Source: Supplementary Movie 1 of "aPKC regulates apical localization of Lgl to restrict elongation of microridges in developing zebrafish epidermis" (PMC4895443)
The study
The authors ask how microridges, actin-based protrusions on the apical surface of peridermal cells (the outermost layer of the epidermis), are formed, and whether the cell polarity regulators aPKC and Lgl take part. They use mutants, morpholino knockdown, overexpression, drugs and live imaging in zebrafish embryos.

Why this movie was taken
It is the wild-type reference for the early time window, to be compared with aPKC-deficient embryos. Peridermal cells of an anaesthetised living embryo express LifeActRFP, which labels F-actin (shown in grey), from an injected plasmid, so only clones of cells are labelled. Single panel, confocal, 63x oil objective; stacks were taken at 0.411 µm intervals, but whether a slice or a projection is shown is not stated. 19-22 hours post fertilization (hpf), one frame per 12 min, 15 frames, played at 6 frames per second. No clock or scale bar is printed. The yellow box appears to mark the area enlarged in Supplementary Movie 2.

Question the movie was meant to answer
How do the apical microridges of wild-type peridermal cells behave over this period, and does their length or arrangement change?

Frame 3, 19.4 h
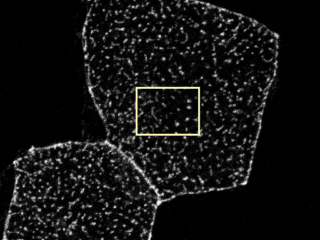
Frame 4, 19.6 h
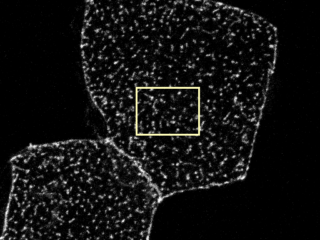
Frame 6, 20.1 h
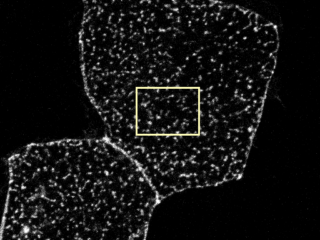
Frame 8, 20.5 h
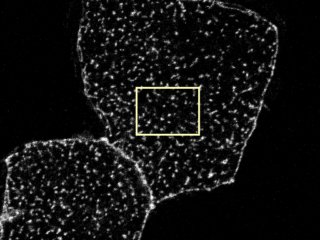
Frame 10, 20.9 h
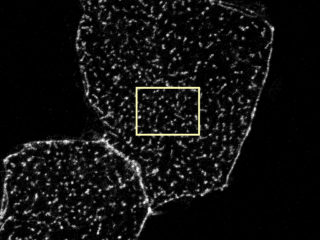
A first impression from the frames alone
Long-lived bright actin focus appears to travel steadily to the cell border and then disappear. Seen: a compact focus far brighter than any dot is present from 19.9 h. In successive frames it lies closer to the far border, becomes a hazy patch beside it at 20.5 h and a compact focus on it at 20.7 h. It is gone at 20.9 h, when paired strands are left there. The order of positions looks like one directed path lasting about 50 min, unlike the dots, which cannot be followed for 12 min. Inference: an actin-coated vesicle or engulfed debris, an actin-rich part of a cell beneath, or a cortical contraction focus could do this. It precedes the protrusion loss by about an hour, but no link is shown.

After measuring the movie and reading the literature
Bright actin spot drifts to a cell's edge
In one cell of living fish skin, one unusually bright clump of actin lies closer to the cell's border in each of five 12-minute frames, spreads out beside the border in the fourth, is compact on it in the fifth and is gone in the next; what the clump is cannot be told from this movie.

What cannot be settled comes first: the movie has no depth, no second marker and 12 minutes between frames, so the cause of this single event is untested.

What is seen holds up. In one of two labelled peridermal cells, a clump much larger and brighter than any microridge dot enters at the image edge at 19.9 h. Its core covers 35-69 px, against a median of 2 and a maximum near 10 for dots. A detector finds it in frames 5, 6, 7 and 9 and otherwise only one cell vertex in the movie. Its distance to the local border falls from 30 to 23, 11, 3 and 0 px while the border hardly moves. Drift-corrected, the path is nearly straight; none of 200,000 sets of random positions was as straight with such short steps. One moving object is therefore likely, but inferred. In frame 8 there is no compact core, and after border correction the signal dips there, which counts against a simple intact body. The 'paired strands' resemble double border lines seen elsewhere.

Repeats are poor. Directed travel was seen in none of five other movies. In one of them, at two frames per minute, a hazy patch condenses within about five minutes and stays bright for over 20 minutes. It hardly moves, is cut by the image edge, and passes the same detector in only 5 of 100 frames. Other bright foci are a division site in the continuation of this field, a closing corner gap and a bright, probably deeper structure.

Two explanations are nearly level. An actin coat around a small body, perhaps debris (about 35%), fits the shape and known engulfment by younger zebrafish surface epithelium, but no debris is seen. A labelled cell beneath (about 33%) fits hazy wisps in frames 5-7, but similar haze occurs in the large cell. A closing junction, unrelated foci and a division remnant are less likely.

The suggested link to later protrusion loss is not shown. Dot counts fall from 64 to 24 and return to 61 by the second frame of the continuation movie. The large cell loses dots similarly just before dividing, as described by another group.

The source paper neither mentions nor shows the event in what I read. My searches found no report of such a slow travelling focus in periderm. As one unidentified event it ranks low.

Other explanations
1) Actin-rich part of a labelled cell beneath, about 33%. FOR: labelling is mosaic from an injected plasmid; hazy, star-shaped wisps lie at about (48,197), (40,193), (26,200) in frames 5-7, and their haze in frames 6-7 (45.6, 48.0) exceeds the interior maxima of frames 8-15 (19-29). A bright fibrous structure with foci comes in under or beside dotted cells in Movie 15. AGAINST: maxima up to 40 occur in frames 1-4 and the large cell reaches 51 in frame 7, so the wisp track is weak; no cell outline; the focus looks as sharp as the dots. A sensory growth cone is less likely: peripheral axons average about 41 um/h, 0.7 um/min.
2) Closure or extrusion of a small unlabelled neighbour, about 12%. FOR: in Movie 7 frames 1-4 a corner gap closes into a bright focus that fades. AGAINST: here the focus starts 30 px inside the cell.
3) Unrelated foci, about 10%. AGAINST: no other interior focus in 15 frames and 0 of 200,000 random paths match. Foci that depend on each other are not excluded.
4) Cytokinetic ring or midbody remnant, about 7%. FOR: the large cell later divides with a bright focus, and the small cell's dots fall and recover as around division. AGAINST: that focus is 148-483 px against 20-54 px here by the same measure; no furrow near the track; the dot loss comes after the focus.
5) Drift, about 3% as sole cause: border and corners shift under 6 px while the distance falls by 30 px.

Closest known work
Nearest: PMC13522565 (passages opened): zebrafish surface epithelium engulfs apoptotic targets with F-actin-enriched cups, and basal epithelial arms push targets. Same: actin around small bodies in a surface epithelium. Differs: 4-8 hpf, induced apoptosis, labelled targets; pushed targets are selected above 8.2 um/min, about 30 times faster than here. Left as new: only the slow, one-way approach to a border in one peridermal cell at 20 hpf, cause unknown.
PMC4309568 (passages opened): microridges reduce to sparse foci before cytokinesis and reform. It bears on the later dot loss; no travelling focus in those passages.
PMC8034978 (passages opened): apical cytokinetic bridges in the gastrula surface layer.
PMC3121664 (passages opened): sensory axon F-actin and growth rates.
PMC6224566, PMC5665469 (openings only): cell extrusion with actomyosin rings in zebrafish embryonic epithelia.

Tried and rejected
Drift: two registrations and a local border fit. Chance order: random-path null. Bright dots: size and detector. Haze track of a deep cell: suggestive in frames 6-7, not beyond the large cell's haze. Conserved signal: weakened by border correction, with a dip in frame 8. Strands as a residue: not evidence, since double border lines occur elsewhere. Link to the later dot loss: not shown. Dot counts in the small cell are 64, 57, 45, 36, 24 in frames 10, 12-15, then 24, 61, 65, 70 in Movie 13 frames 1-4, so the loss is reversed. The large cell shows a similar loss just before it divides (Movie 13 frames 24-27), with no travelling focus noticed beforehand. A furrow of the small cell is not visible in the field, so division there is inferred.

